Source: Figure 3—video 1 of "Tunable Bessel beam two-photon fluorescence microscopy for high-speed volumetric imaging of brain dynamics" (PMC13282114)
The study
The authors build an optical module that gives a two-photon microscope a long, thin, adjustable focus (Bessel beam), and use it to image blood vessels, neurons and microglia in the cortex of living mice through a cranial window.

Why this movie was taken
In awake mice the brain can move sideways and in depth. The same 400×400 µm field was filmed with two beams. Left ("Gaussian"): a conventional focus about 2 µm deep, giving a thin optical section about 60 µm below the brain surface (pia). Right ("tBessel"): a focus about 80 µm long, so each frame is a projection through that depth. The signal (white) is vasculature; for vascular imaging the paper injects fluorescent dextran into the blood, but the exact dye and mouse line for this movie are not stated. Acquisition 30 Hz; the printed clock runs from 0 to about 59.8 s (it is absent from the left panel in the last frame). Scale bar 50 µm.

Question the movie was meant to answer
How does the image of the vessels behave over time with each type of beam in a living mouse?

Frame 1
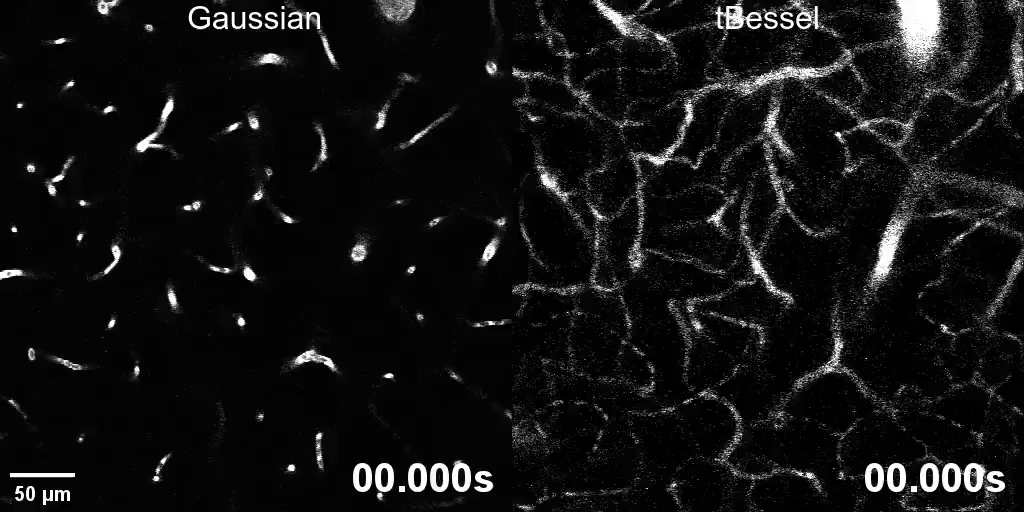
The upper cortex of this living mouse is fed by a continuous vascular mesh. Known anatomy runs from pial arteries through penetrating arterioles into capillaries, where oxygen and glucose reach neurons and glia, then out through venules. Endothelial cells line every vessel, with contractile smooth muscle around arterioles and pericytes along capillaries. If the signal is injected dextran, as elsewhere in the paper, it fills the plasma, while red cells exclude it.

In the thin optical section, about 60 µm below the pia, winding capillaries cross the plane as isolated dots and short segments. The projection through about 80 µm of depth joins such fragments into branching paths: the small arch in the lower part of the section lies where a forked vessel appears in the projection. The widest, brightest trunks are probably pial or penetrating vessels, but artery and vein cannot be told apart here. Several lumens have dark centres or mottling, consistent with red cells surrounded by plasma, though one frame cannot demonstrate flow.

The experiment asks how this network appears as the brain shifts within the skull, as it can with locomotion, breathing or heartbeat. Axial displacement should swap the capillary segments in the thin section while largely preserving the projection. This frame is the baseline; no movement can be judged yet.

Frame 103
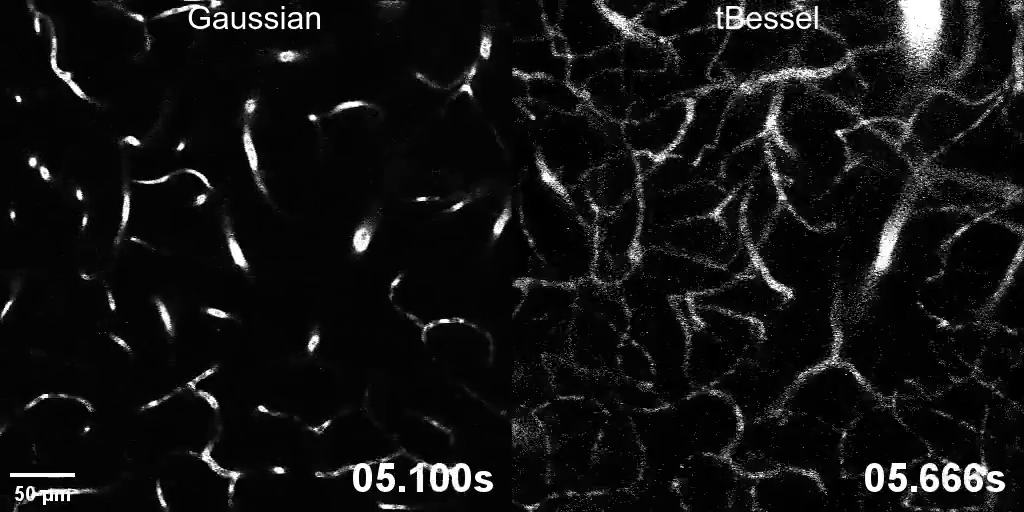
The tissue has jumped in depth relative to the focus, carrying a different layer of the capillary bed through the thin section. For almost 5 s the same vessel profiles stay in place, apart from one slight, brief swing near 1.9 s. Then nearly all are replaced between 4.89 and 4.98 s, and the lower fork is cut through its stem instead of its branch point. Regrowth is far too slow for this, and dilation or altered flow would change calibre or brightness without exchanging the vessels. Several newly sectioned vessels, such as the sinuous capillary near the bottom, match paths already in the projection. The steep, wide vessel right of centre moves only about 8 µm, so the shift is mainly axial. It must exceed the 2 µm section, but its size and direction cannot be read here.

A change completed in about 0.1 s is too fast for focus drift and is probably a body movement shifting the brain; in other awake mice, motor behaviour moves the cortex axially by several micrometres (PMC7318612). The projected network keeps its branches throughout. It trembles sideways by about 1-2.5 µm during the first seconds, while the thin section is almost still, so the two beams do not seem to be following the same movements.

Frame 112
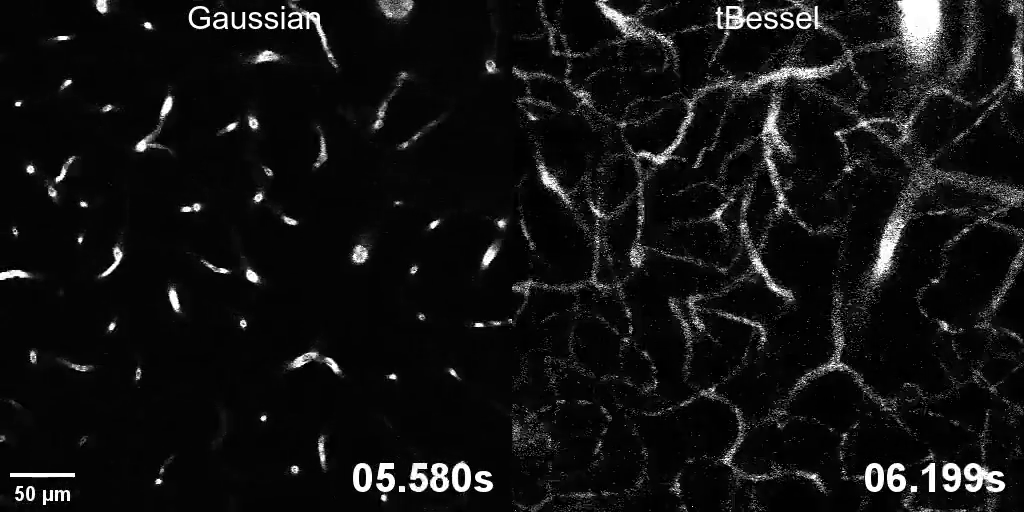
The brain swings back from the displacement and passes its starting depth. The capillaries that left the thin section return gradually until 5.40 s, then most are exchanged by 5.49 s, when the lower fork is again cut at its branch point, much as at the start. By 5.58 s that junction has opened into an arch made of the fork's two arms, so the section has crossed to the other side of its starting level. Long in-plane capillaries shrink to dots as others enter, while the steep, wider vessel right of centre becomes smaller and rounder and ends about 4 µm to the other side of its resting place. That is expected if an oblique vessel moves mainly in depth.

So quick a reversal, with overshoot, fits a transient brain displacement driven by the body, perhaps with recoil of compliant tissue, though behaviour is not recorded here. The projected network keeps its main branches and hardly moves, by about 0.2 µm or less, with only modest brightness changes.

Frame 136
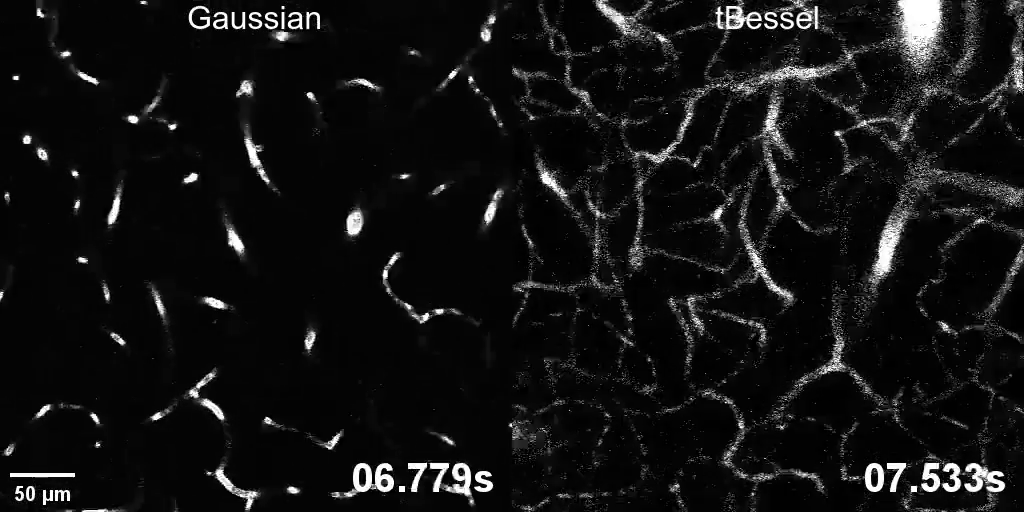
The brain swings across its starting depth, from one side to the other, within about 0.3 s. After 5.58 s it first moves farther along the overshoot: the arms of the lower fork separate by 5.7 s and stay apart until about 6.3 s. A sideways jolt of about 20 µm interrupts this at 5.79 s and has reversed by 5.88 s. Between 6.48 and 6.69 s the section sweeps back through the fork to its stem and beyond, and long, winding capillaries enter. The sinuous capillary near the bottom, seen in the first displacement, is back at 6.78 s, so the tissue revisits a similar depth.

From 6.60 to 6.78 s the upper and middle vessels slide about 20 µm, while the lowest move much less. The slip is equal from left to right, and fades only down the field, so it is probably motion during the raster scan more than uneven tissue strain. Several newly sectioned capillaries look beaded, consistent with single-file red cells separated by plasma.

The projected network stays within about 0.3 µm throughout, even during the 20 µm jolt. A long focus cannot hide sideways motion, so this recording was probably made at a different time and did not sample these swings.

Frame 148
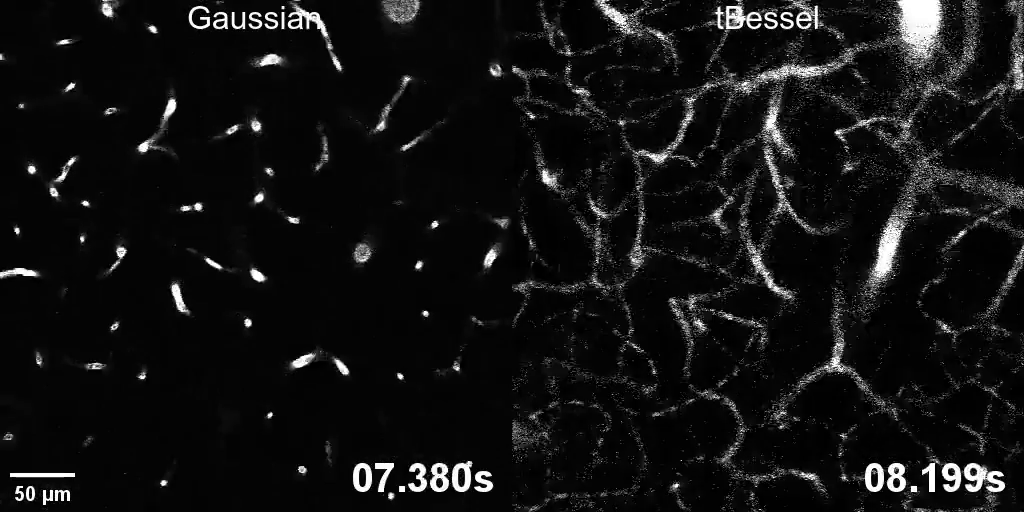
The brain completes a second excursion in depth and again swings back past its starting level. At 6.90-6.99 s it has moved beyond the 6.78 s layer: the sinuous capillary near the bottom is broken up, a looped capillary enters on the right, and the wide vessel right of centre reaches its largest profile. By 7.20 s the sinuous and hook-shaped capillaries are both back. They remain until 7.29 s, and then by 7.38 s the lower fork has returned as an arch of separated arms, on the opposite side of its resting junction. The capillary layers reappear in reverse order, as expected if the tissue goes out and back along nearly the same path. Between 6.78 and 7.20 s the upper vessels also regain about 20 µm of sideways slip.

Repeated swings across the starting level over about 2.5 s suggest a bout of body movement rather than a single push and recoil, though behaviour is unrecorded. At 7.38 s, dark-centred capillary profiles and dim, mottled wider lumens are consistent with red cells excluding dye. The projected network keeps its branches and does not move sideways; its wide vessel is slowly broadening and brightening.

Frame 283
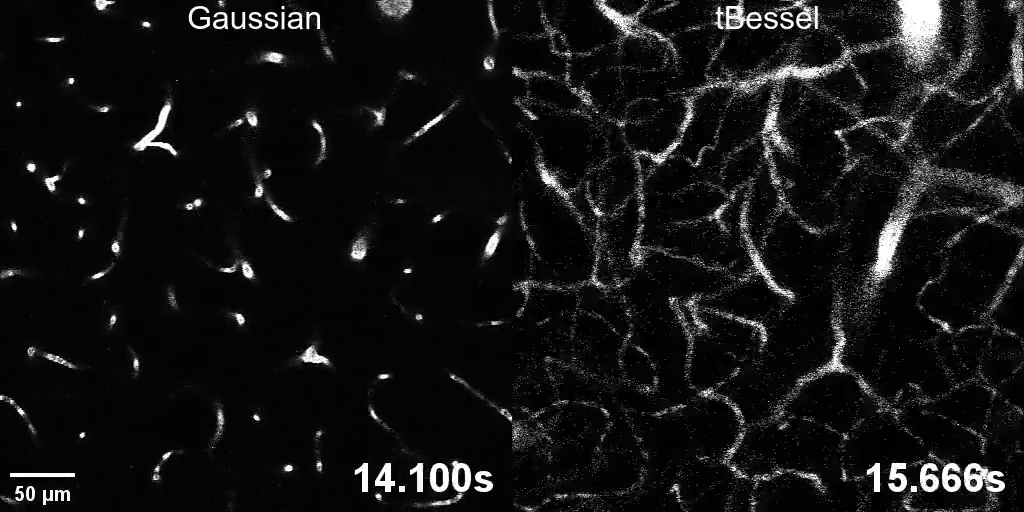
The brain keeps shaking for almost another second, then creeps back in depth over several seconds. Until about 8.2 s the thin section jolts sideways by some 10-20 µm several times, while the fork's arms stay apart; at 8.10 s the vessel pattern is briefly replaced, then restored. From about 8.2 s the rapid motion dies away. The upper Y joins up and fills, and the arms of the lower arch converge on a single branch point by about 10.4-11.8 s, with a few micrometres of wobble on the way. Those vessels stay almost in place sideways, so the section is travelling along a fork whose arms slope through depth. Little changes from 11.79 to 14.10 s. A slow return after shaking is probably viscoelastic relaxation, though a posture change could contribute.

The projection shows a different process. Its wide vessel, with its side branch and the stem of the lower fork, widens and brightens until about 9.5 s, shrinks until 12.7 s and widens again, between roughly 12 and 14 µm, while neighbouring vessels do not follow. With this kind of beam, brightness follows vessel size, and awake cortex shows such oscillations near 0.1 Hz (PMC7693336), so this is probably vasomotion of one arteriolar tree. A brief sideways jolt of about 5 µm at 11.33 s recovers within 0.1 s.

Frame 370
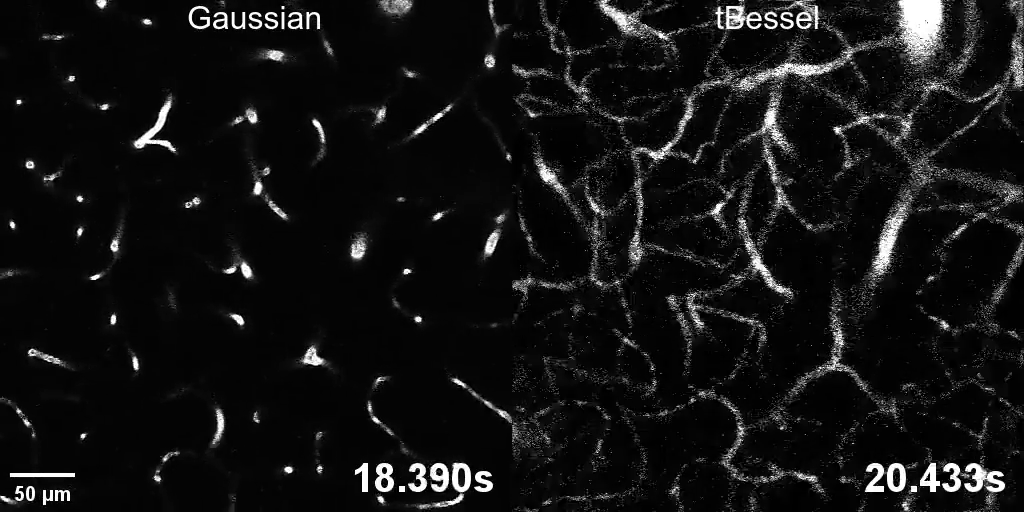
The brain is now nearly still in depth, apart from brief, small swings. In the thin section most capillaries hold their positions from 14.10 to 18.39 s, including the upper Y and the lower branch point. At 14.70 s the winding capillary along the lower edge suddenly strengthens and others shift, then the arrangement is almost restored by 14.79 s, and a fainter twitch follows at 16.68 s. The lower branch point ends slightly narrower, closer to its stem, so the resting level has shifted by perhaps a few micrometres. Dark-centred and beaded lumens persist, as expected of red cells in plasma.

In the projection, the wide vessel right of centre narrows from about 14.3 µm at 16 s to about 12 µm by 20.4 s, and it dims together with its side branch and the lower fork's stem. Neighbouring vessels do not share this slow change, so a depth shift of the whole tissue is a poor explanation. Smooth muscle constricting one arteriolar tree, as the other half of the same oscillation, is more likely, although no marker identifies the vessel as an arteriole. At 20.43 s a separate sideways shift of about 2.5 µm briefly dims several unrelated vessels as well.

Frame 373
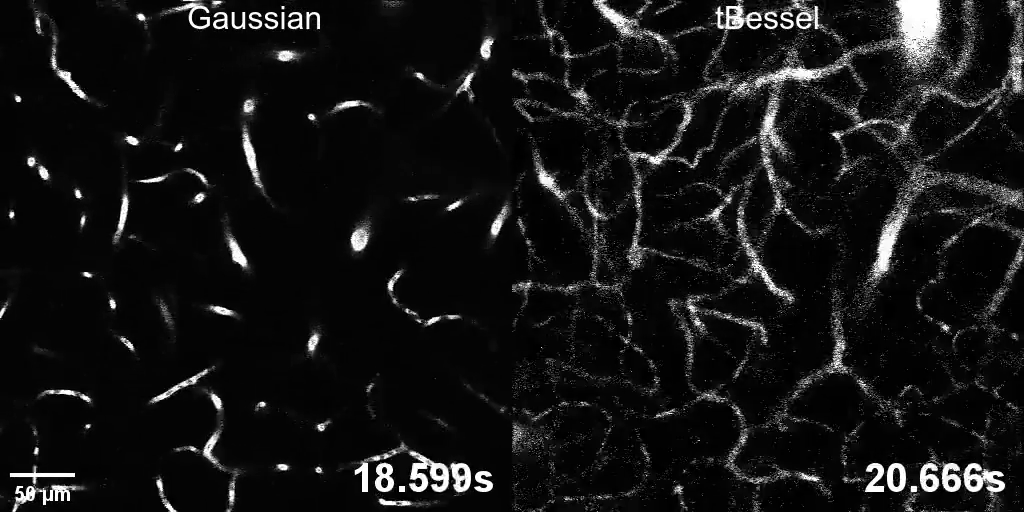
The brain jumps in depth a third time, ending several seconds with only brief, small swings. Most of the capillary exchange happens within 0.09 s of 18.39 s, continues more modestly to 18.60 s, and has not begun to reverse. The upper Y separates into two dots, while the lower branch point becomes a single oval, probably the fork's stem. Since the section earlier crept from the arms to that junction, this jump appears to continue the same way along the fork, only much faster. The wide vessel right of centre shifts under 10 µm, so the motion is mainly axial; an abrupt body movement is again the likely cause.

In the projection, the main branches persist while the tissue trembles sideways by 1-2.5 µm. The wide vessel, its side branch and the unrelated upper trunk all brighten between 20.43 and 20.67 s, so this quick recovery is an effect of motion. It does not undo the slower narrowing of the wide vessel, which still measures only about 12 µm: arteriolar tone usually changes over a second or more, and that part of the dimming remains.

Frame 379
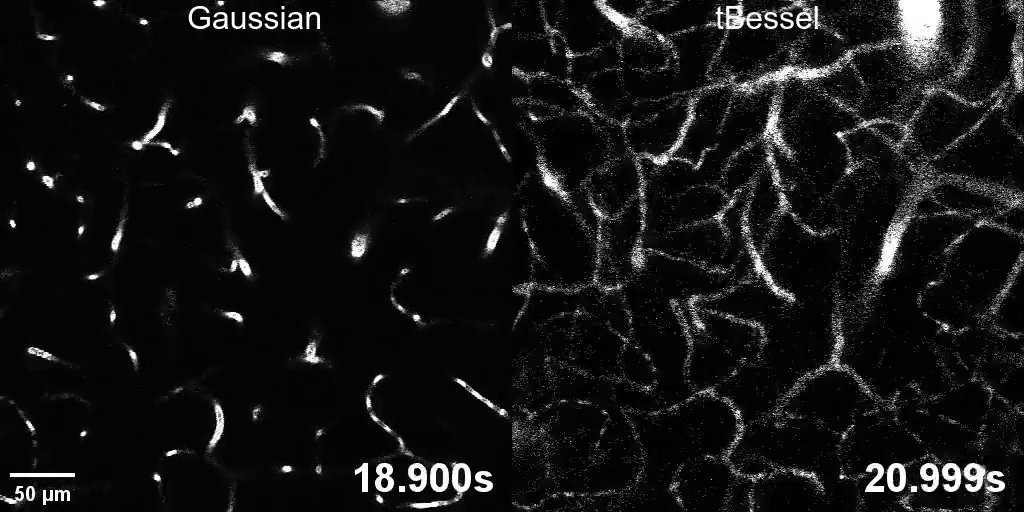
The brain is now relaxing back toward the depth it held before the third jump, and more gradually than it left. Where most of that jump took under 0.09 s, this return is spread across about 0.3 s. The vessels reassemble in reverse order: the two dots left by the upper Y sprout connecting arms by 18.78 s and form a joined fork by 18.90 s, while the oval stem of the lower fork spreads at its base into the branch point again. That supports the earlier reading of the oval as the stem. A long, straight capillary at lower left fades as its layer leaves the section, and short side branches come into view on the central vessel.

A fast displacement followed by a slower return is probably an abrupt movement followed by recoil of soft, viscoelastic tissue, though a slower second movement would look similar. The wide vessel shifts only about 5 µm, so motion is still mainly axial. The projected network keeps its branches, with minor brightness changes.

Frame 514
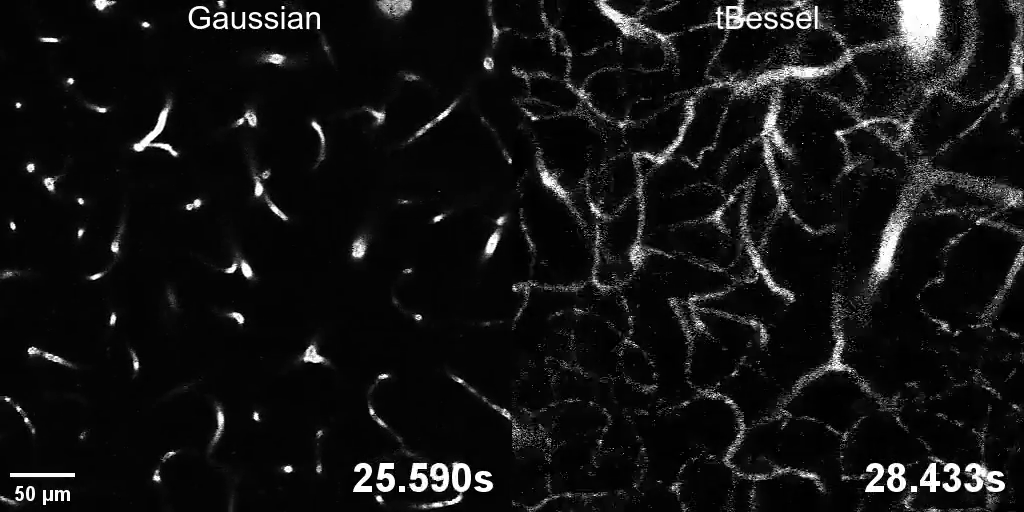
The brain finishes settling after the third jump, then shakes through a run of smaller swings lasting about 2 s. At 22.29 s the lower branch point broadens toward its arms; by 22.38 s it has narrowed to the stem side, where the section lingers and returns in further pulses at 22.5, 23.1 and 23.7 s. At 23.88 s it flips back to the arms, and the motion dies away by about 24.3 s. Each quick reversal takes about 0.1 s, and sideways slip is only about 5-7 µm. Irregular swings in both directions suggest repeated body movement, such as grooming or shifting posture; a heartbeat-linked pulsation should recur throughout the recording.

Afterward the vessels are steady, with the lower branch point more triangular, the central vessel's middle faded and the loop to its right thinner than before 22.2 s. The resting depth has thus moved slightly toward the fork's arms, probably by a few micrometres.

The projected network keeps its branches. Its wide vessel and connected stem complete another slow cycle, widening to nearly 14 µm at 25.0 s and narrowing to about 11.6 µm at 27.3 s, again without the neighbouring vessels.

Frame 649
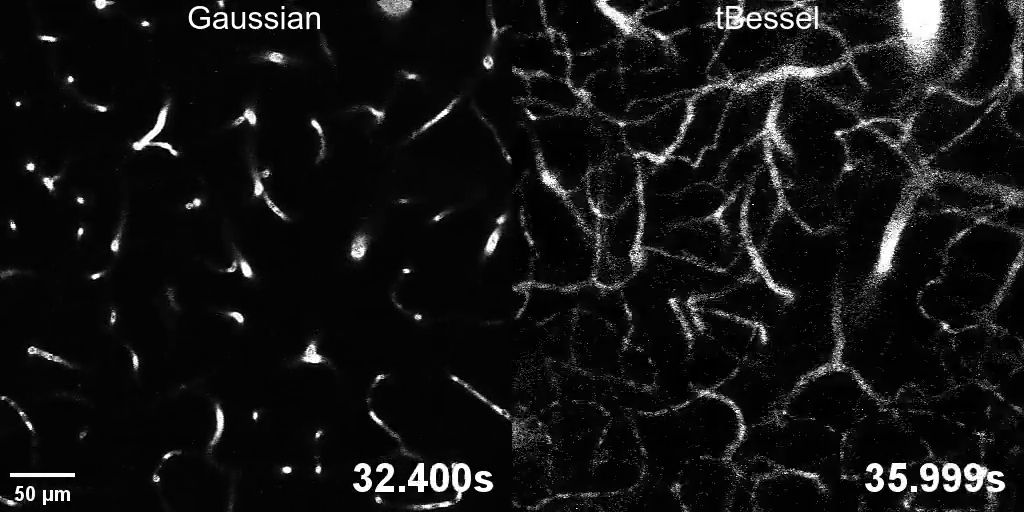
The brain stays almost motionless for nearly 7 s, except for one brief jump in depth. At 28.89 s the upper Y weakens, the central vessel lengthens and the lower branch point narrows to its stem; the change mostly reverses within 0.1 s, and the remainder relaxes more slowly. This is a smaller version of the third jump, and probably a single twitch. Otherwise the upper Y, the lower branch point and the winding capillary near the bottom keep their places and shapes. With the tissue this still, bright and dark beads along some fixed capillaries differ between frames, probably as single-file red cells pass through dye-filled plasma.

The projected network keeps its layout. The wide vessel and the stem of the lower fork stay moderately wide near 30 s, then narrow by about 5-10% toward 36 s, a weaker part of the same slow arteriolar rhythm; the stem's flash at 29.77 s lasts a single sampled frame. The two clocks run at a constant ratio of 0.9, as 30 ms against 33.3 ms per frame would give. Both panels therefore show equal frame counts, and at the stated 30 Hz the right-hand clock gives the true rate.

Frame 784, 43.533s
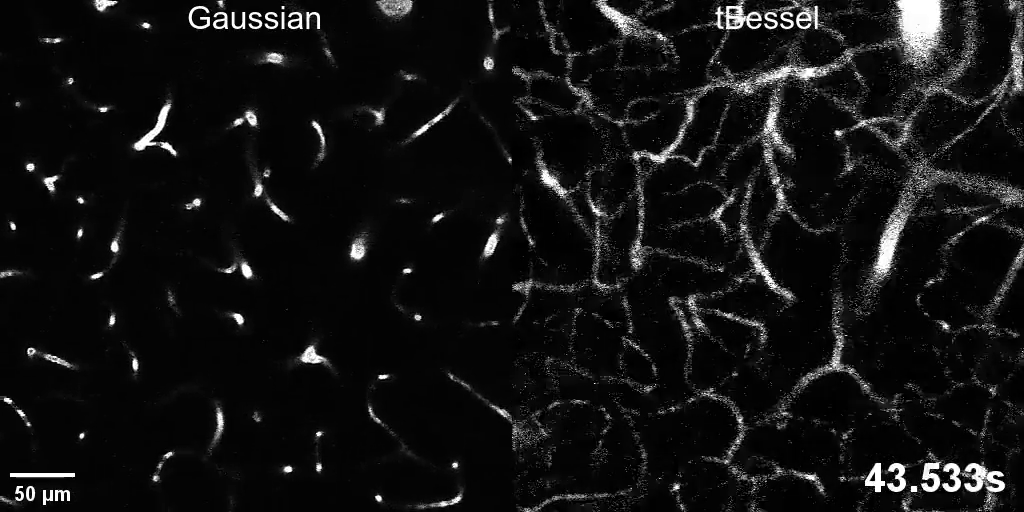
The brain makes two small, quick swings in depth, each followed by slower settling. Near 33 s on the left-hand clock the upper Y weakens and the lower branch point narrows to its stem, then recovers over a second or more. At 35.88 s the section flips the other way: the branch point spreads toward its arms and the short capillary left of centre brightens. Most of this reverses by 36.0 s, but the tissue settles at a slightly different level, with the straight capillary at lower right and the sinuous one near the bottom dimmer than before. That lasting change therefore follows a sudden movement, not a steady creep, and afterward the vessels hold still.

The projection is shaken sideways by up to about 6 µm between 36.3 and 37.1 s and returns to place. Its wide vessel and the lower fork's stem narrow to about 11.4 µm in the wide vessel by 37.8 s, widen to about 13 µm at 39.8 s and narrow again by 41.3 s. Neighbouring vessels do not follow this cycle, so tone in one arteriolar tree explains the stem's fading and recovery better than a depth shift. Bead patterns still vary, as passing red cells would produce.

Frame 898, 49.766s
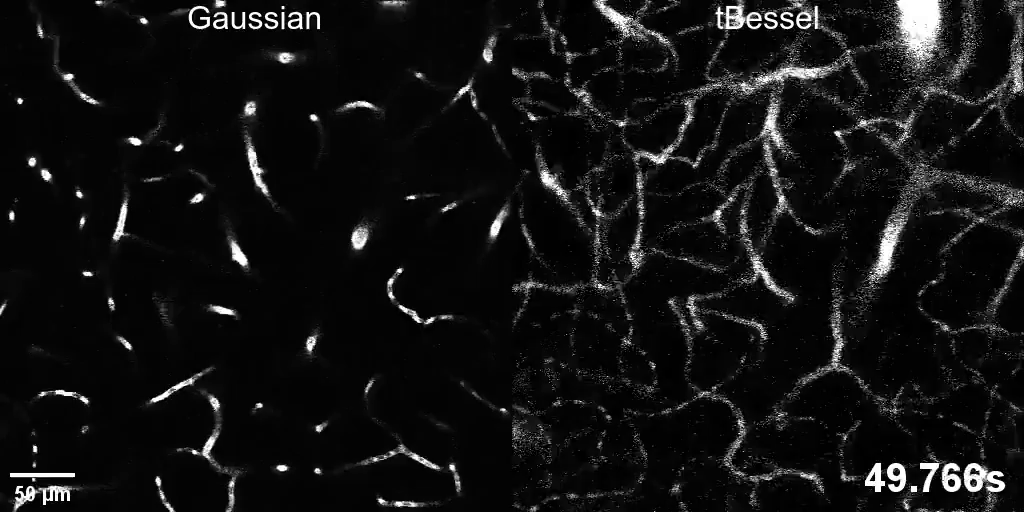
The brain jumps in depth a fourth time, after holding still for several seconds with no further measurable creep. The capillaries in the thin section stay fixed until 49.53 s, begin to change at 49.67 s, and most have been exchanged 0.1 s later. The upper Y has split into separate dots and the lower branch point has shrunk to the oval I read as its stem, so the tissue has moved in the same direction as in the third jump and reached a similar offset. On the right, two capillary dots have joined into one hooked segment: the earlier section cut the capillary's two ends, and this one lies along the bend between them.

The wide vessel right of centre shifts only about 10 µm, partly expected if it runs obliquely, so the motion is again mainly axial. This is probably another abrupt body movement; no recoil is visible yet.

The projected network keeps its main branches and stays in place. Its wide vessel peaks at about 13.6 µm near 44.7 s and then narrows gradually to about 12 µm, another swing of the slow arteriolar rhythm and unrelated to the sudden jump in the thin section.

